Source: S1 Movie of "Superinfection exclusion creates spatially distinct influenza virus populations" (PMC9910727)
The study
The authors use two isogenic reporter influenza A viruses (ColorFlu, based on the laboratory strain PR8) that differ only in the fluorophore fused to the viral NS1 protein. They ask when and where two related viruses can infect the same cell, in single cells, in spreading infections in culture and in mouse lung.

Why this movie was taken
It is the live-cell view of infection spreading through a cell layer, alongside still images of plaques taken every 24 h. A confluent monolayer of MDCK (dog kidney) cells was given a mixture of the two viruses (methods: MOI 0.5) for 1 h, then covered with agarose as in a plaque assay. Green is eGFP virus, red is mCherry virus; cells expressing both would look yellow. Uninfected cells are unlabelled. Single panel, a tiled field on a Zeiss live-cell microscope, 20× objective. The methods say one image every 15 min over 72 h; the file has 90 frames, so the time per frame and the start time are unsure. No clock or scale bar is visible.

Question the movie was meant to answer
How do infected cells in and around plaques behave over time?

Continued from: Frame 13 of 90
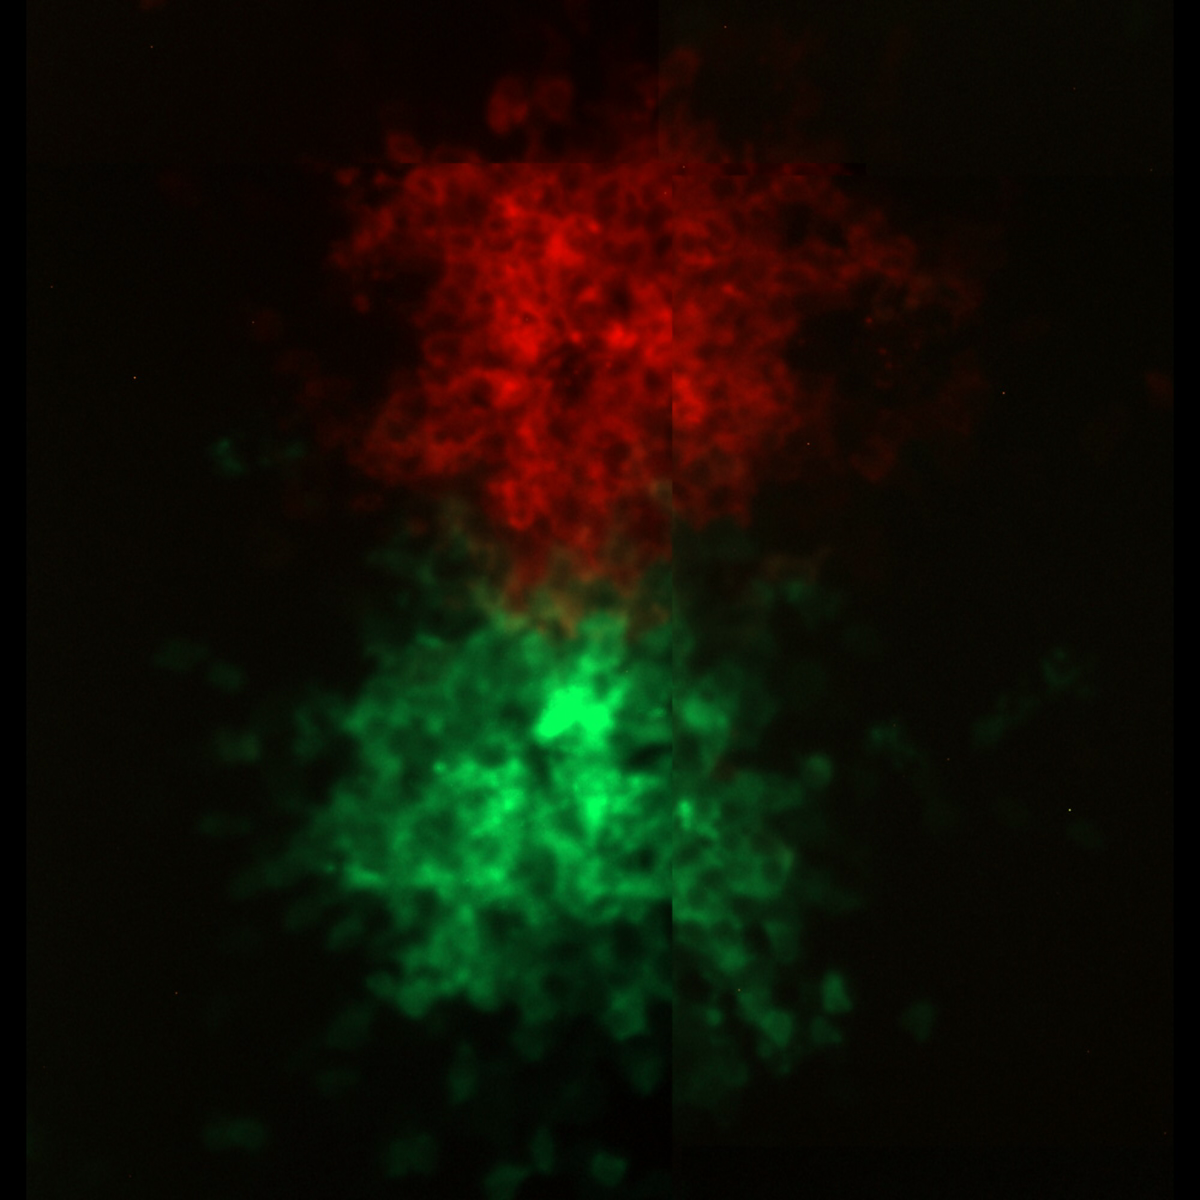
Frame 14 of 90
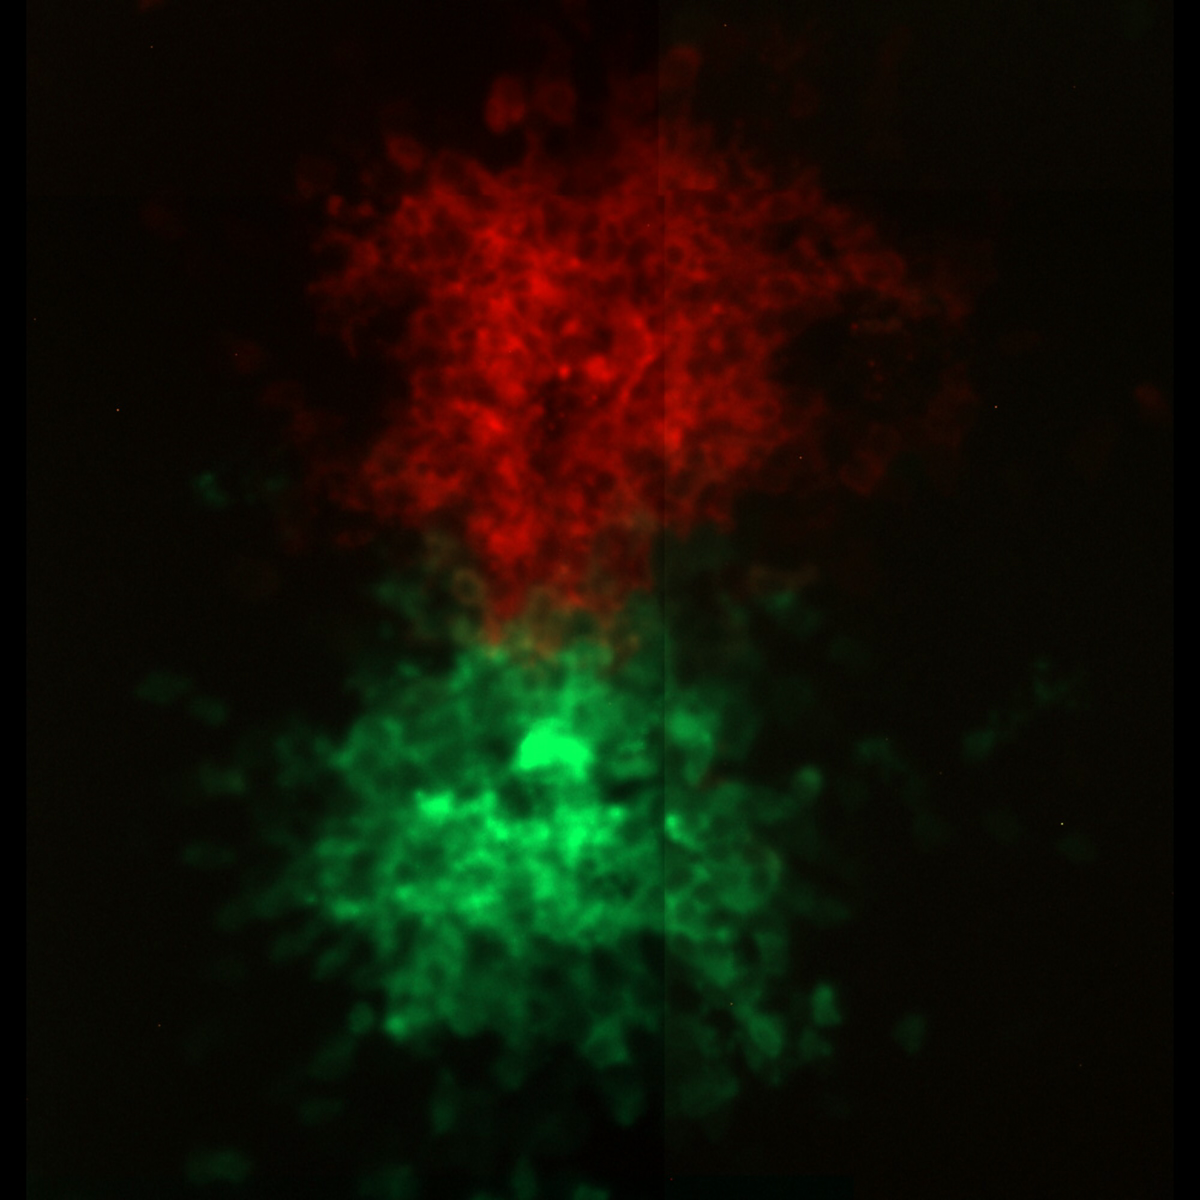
The oldest part of the eGFP focus is still remodelling, and closure there has reversed. The intense clump draws into a smoother, compact dome, and a dark gap reopens beneath it, bordered by newly intense patches. Rounded, NS1-loaded cells are probably contracting and pulling loose from neighbours, while surviving cells still tug on the opening.

The mCherry focus turns the same way: its central gap, which had been closing, widens again by about a sixth, with beaded fragments inside. Cell outlines are no sharper than before, so this is probably a real reopening rather than better focus. Repair is therefore incomplete, as if cell loss and resealing are nearly balanced.

At the contact zone, one cell carrying both signals resolves as a ring, probably cytoplasmic reporter around a dimmer nucleus. It makes coinfection there more convincing, but the shared strip has not widened. The image tiles are joined differently here, so the mCherry focus's apparent lengthening is not spread.

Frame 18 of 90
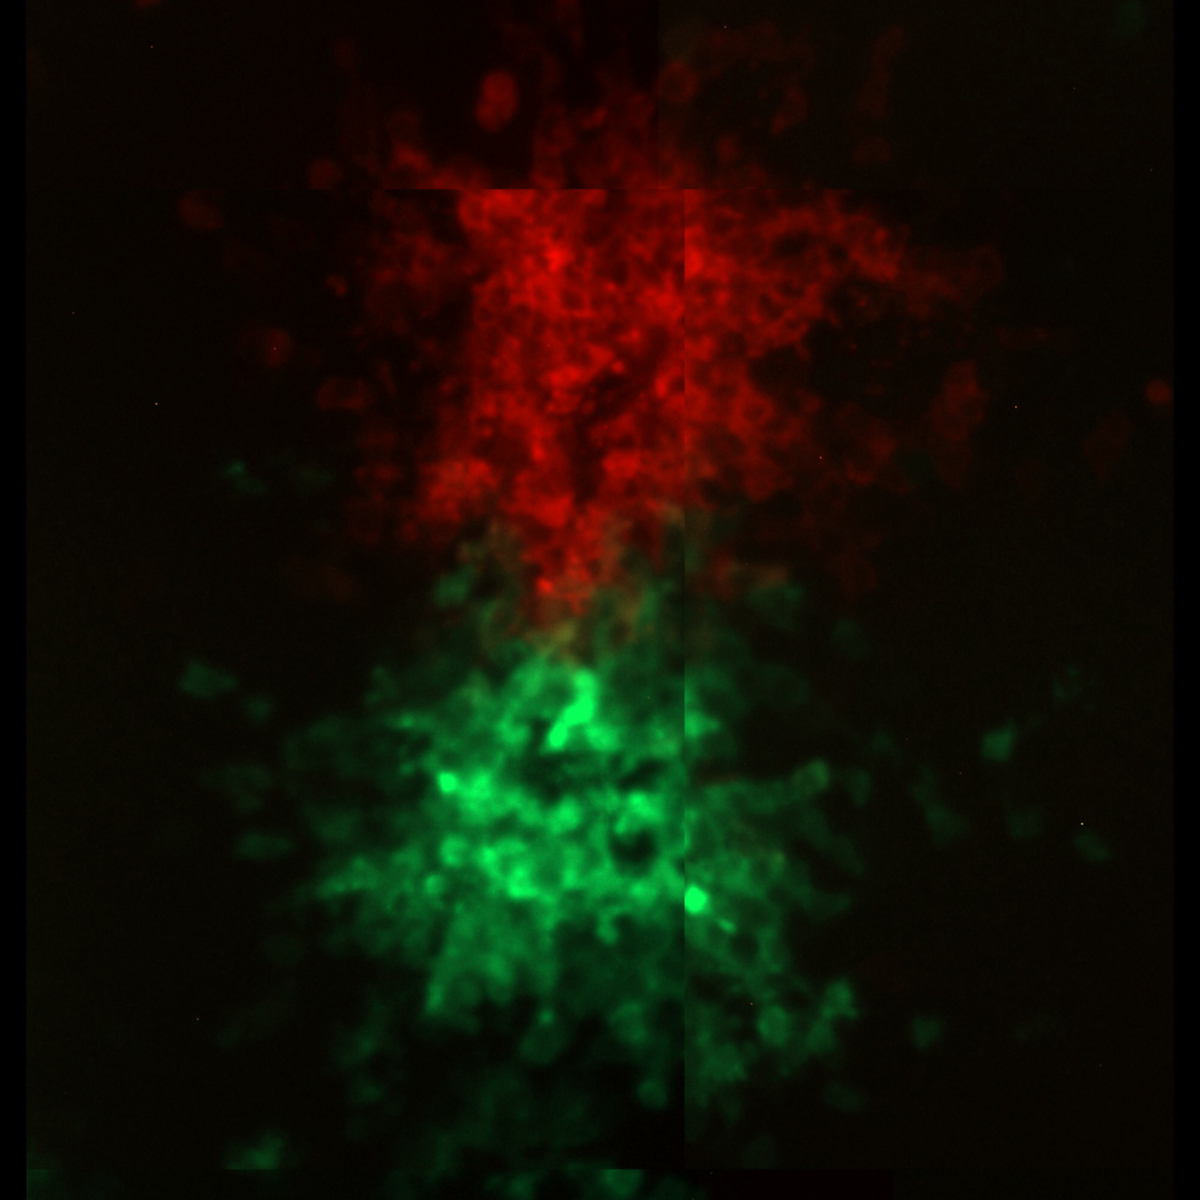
Both foci are losing heavily infected cells faster than the sheet can reseal, while the viruses keep switching on NS1 in cells farther out. In the eGFP focus, the dome of intense cells shrinks gradually, then abruptly reshapes into a narrow slanting strip as the gap beneath it broadens. A second, roughly cell-sized hole opens step by step nearer the seam, ringed by bright cells. Close by, an irregular eGFP-positive patch gives way to a compact, very bright body, probably a cell rounding up to die.

The mCherry focus's central gap now reaches toward the contact zone as a ragged cleft, and its flank away from the seam dims, suggesting cell loss or reporter leakage, though defocus could contribute.

Isolated mCherry- and eGFP-positive cells beyond both foci brighten, probably from infections acquired earlier. At the contact zone, the mCherry tongue narrows and cells with both signals remain few and dim, so the boundary still fits exclusion, but cell loss there could also limit visible coinfection.

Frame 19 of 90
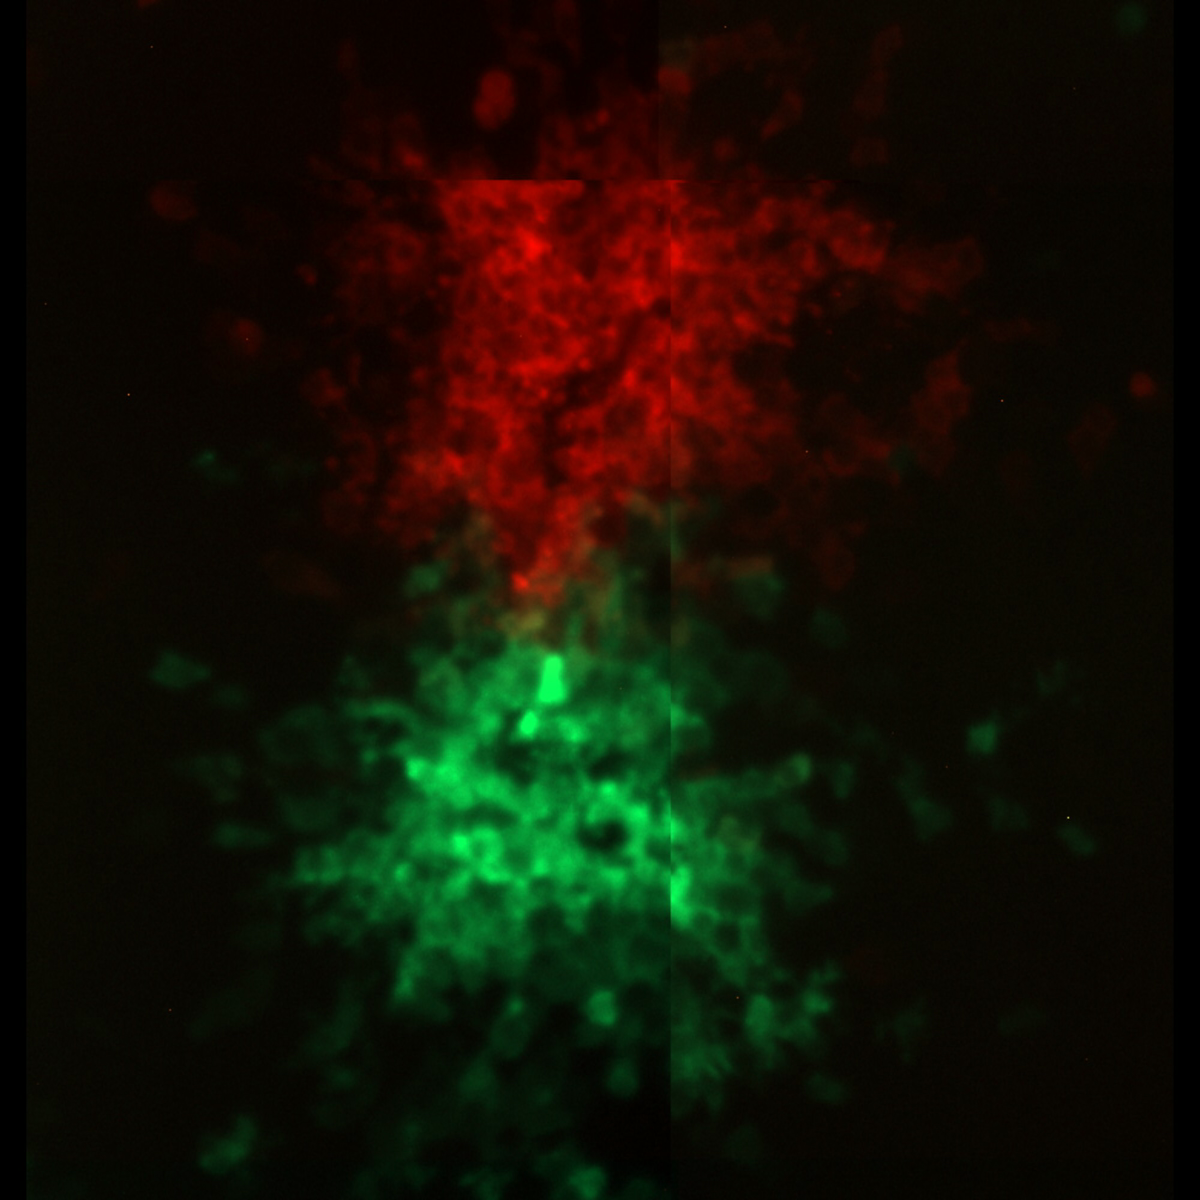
The oldest cells of the eGFP focus are still coming apart, within one frame interval. The slanting strip of intense cells splits into a larger wedge and a small compact body, probably rounded, NS1-loaded cells losing their contacts. The opening beneath them narrows into smaller gaps as dimmer eGFP-positive cells occupy part of it, so neighbours may still be spreading or being pulled inward. The hole near the seam stays open.

The very bright rounded body beside it loosens into a dimmer, irregular patch, and a compact satellite cell turns faint and ragged. Both fit rounding followed by apoptosis or lysis, though the seam now crosses close to the first. Another cell toward the far margin becomes compact and bright, perhaps starting the same sequence.

The mCherry focus's cleft persists as a slanting line. At the contact zone, the same few cells carry both signals and none is clearly added. The foci's displacement is a field jump, not spread.

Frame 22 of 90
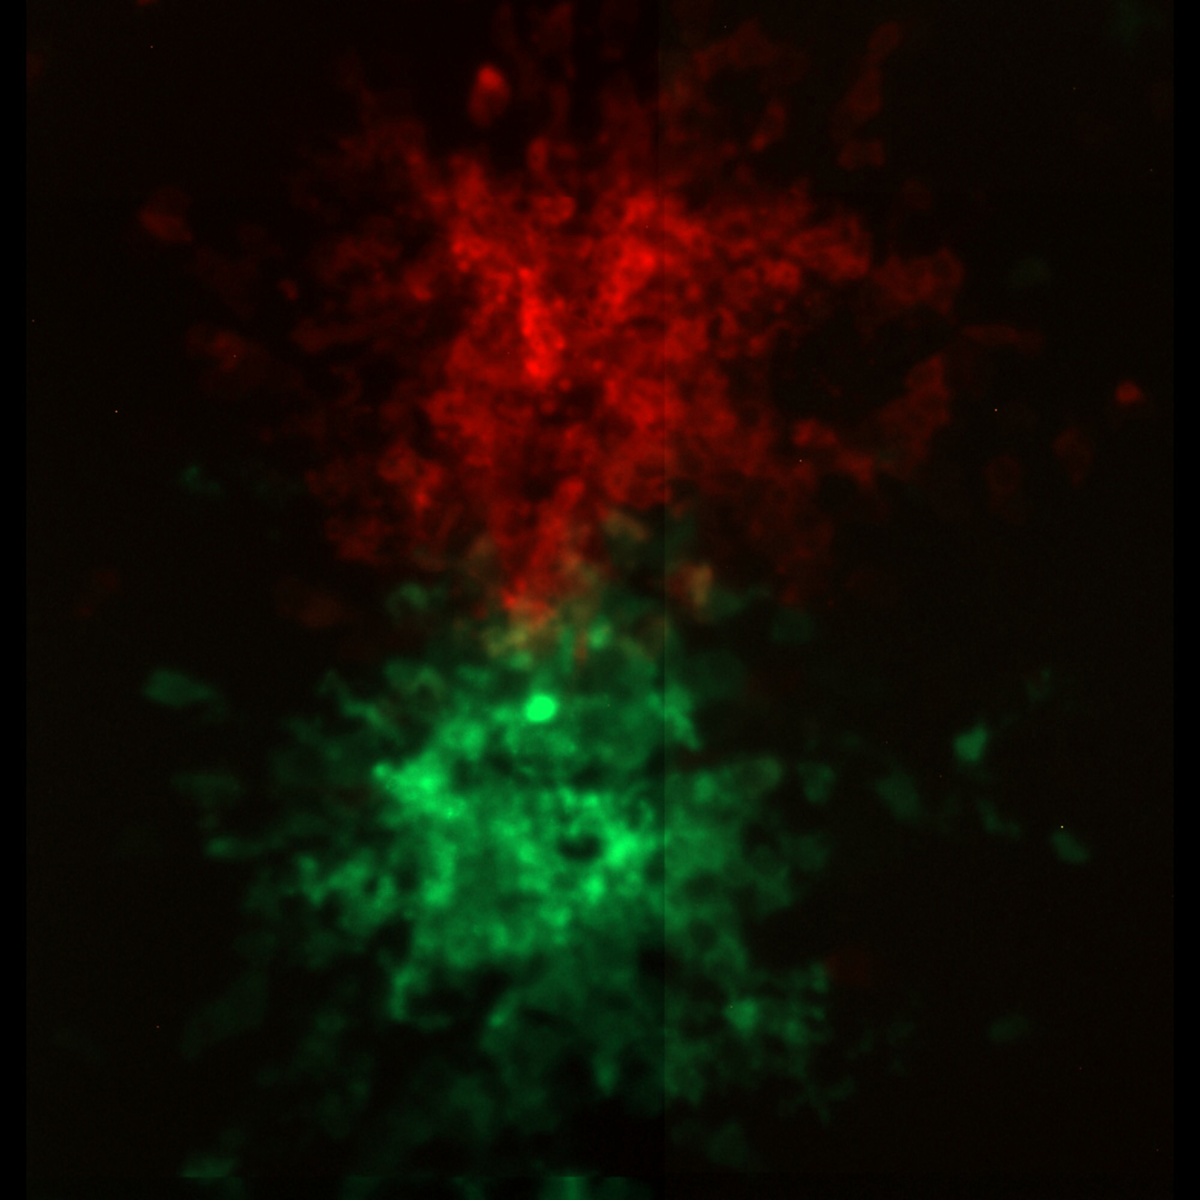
The most heavily infected cells of the eGFP focus keep collapsing. The wedge of intense cells first trails toward its small companion, then within about a frame condenses into one smooth round body, probably a dying cell or cluster that has lost its contacts. The nearby hole shrinks by about a third inside its bright ring, ending as a slit as eGFP-positive material encroaches, so neighbours may be pulling it closed; earlier gaps here have reopened, so this may not last.

In the mCherry focus the slanting cleft breaks into small dark patches while an intense streak forms alongside, probably from cells crowding or contracting, though focus may contribute. The fuller edge there appears as the seam mismatch disappears, so it is not spread.

At the contact zone, a dim, flat patch with both signals becomes a compact, brighter cell, the clearest coinfection candidate yet, although rounding alone would concentrate its reporters. A faint mCherry-positive streak also sharpens just inside the eGFP margin. Both bright interiors still look single-virus, as exclusion predicts.

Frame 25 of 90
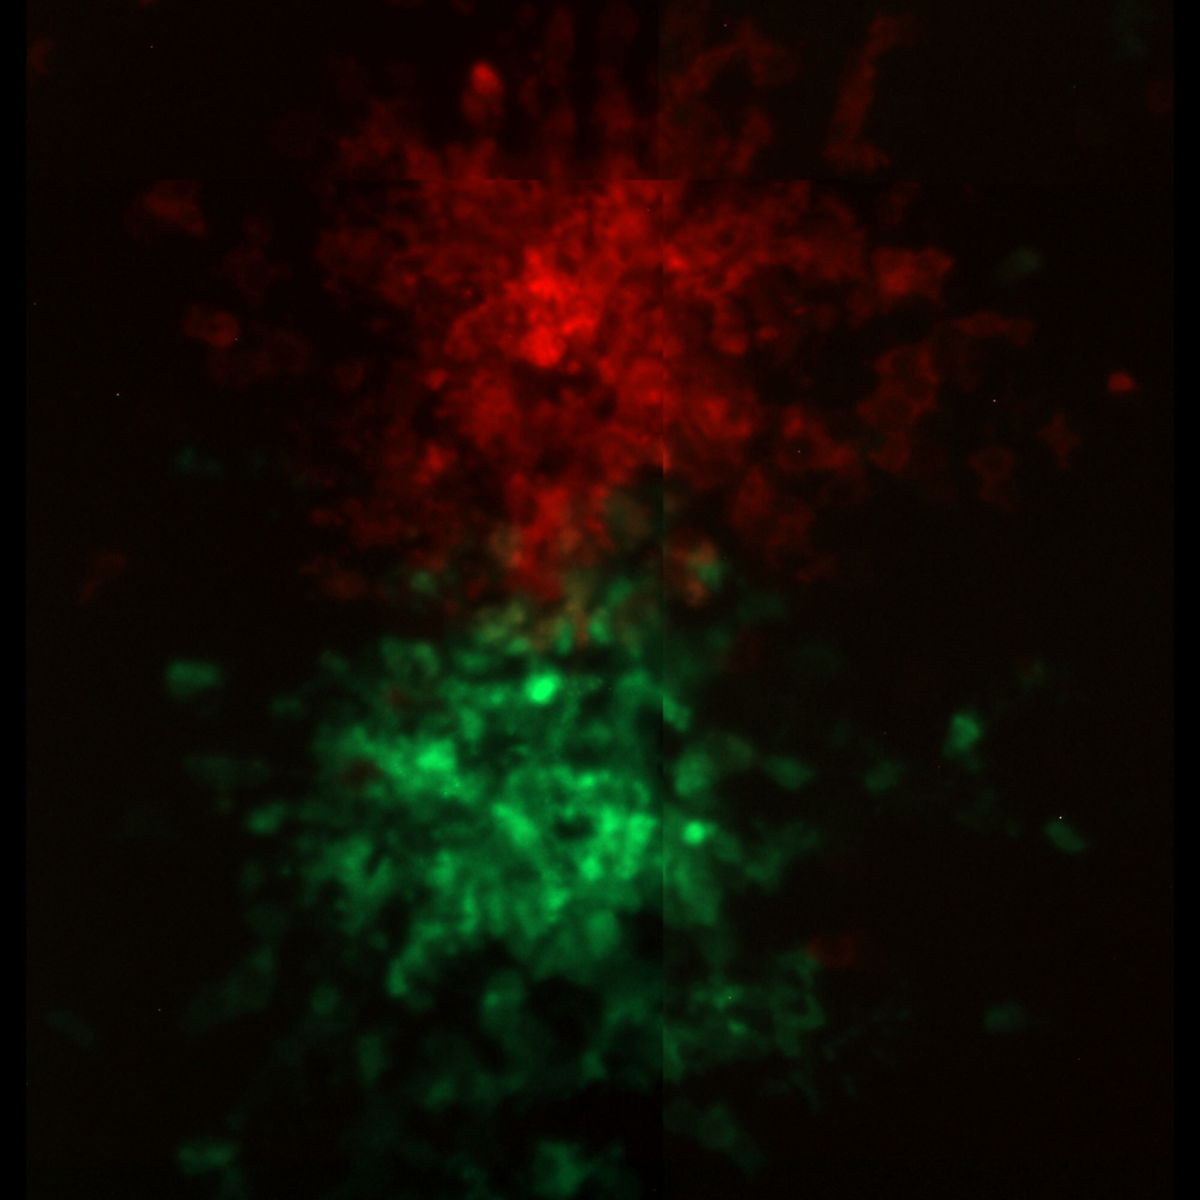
The eGFP focus now contains a few cells expressing only mCherry. Two dim ones emerge in dark gaps on its flank away from the seam, and another brightens near its far margin. They were probably infected by mCherry virus before eGFP virus arrived, so the viruses can mix in space while still excluding each other cell by cell. Low eGFP could be hidden, however.

My coinfection candidate at the contact zone is weakened: it resolves into adjoining eGFP-rich and mCherry-rich parts, probably two neighbouring cells, though movement between channel exposures could do the same. Other dim cells there still carry both signals.

Meanwhile the eGFP sheet grows lacier as gaps open below the persistent round body. An arm of bright cells beside the hole gives way within a frame to a compact body, probably another cell rounding up. In the mCherry focus, the intense streak bunches into a cluster above a remaining gap, suggesting contraction or crowding.

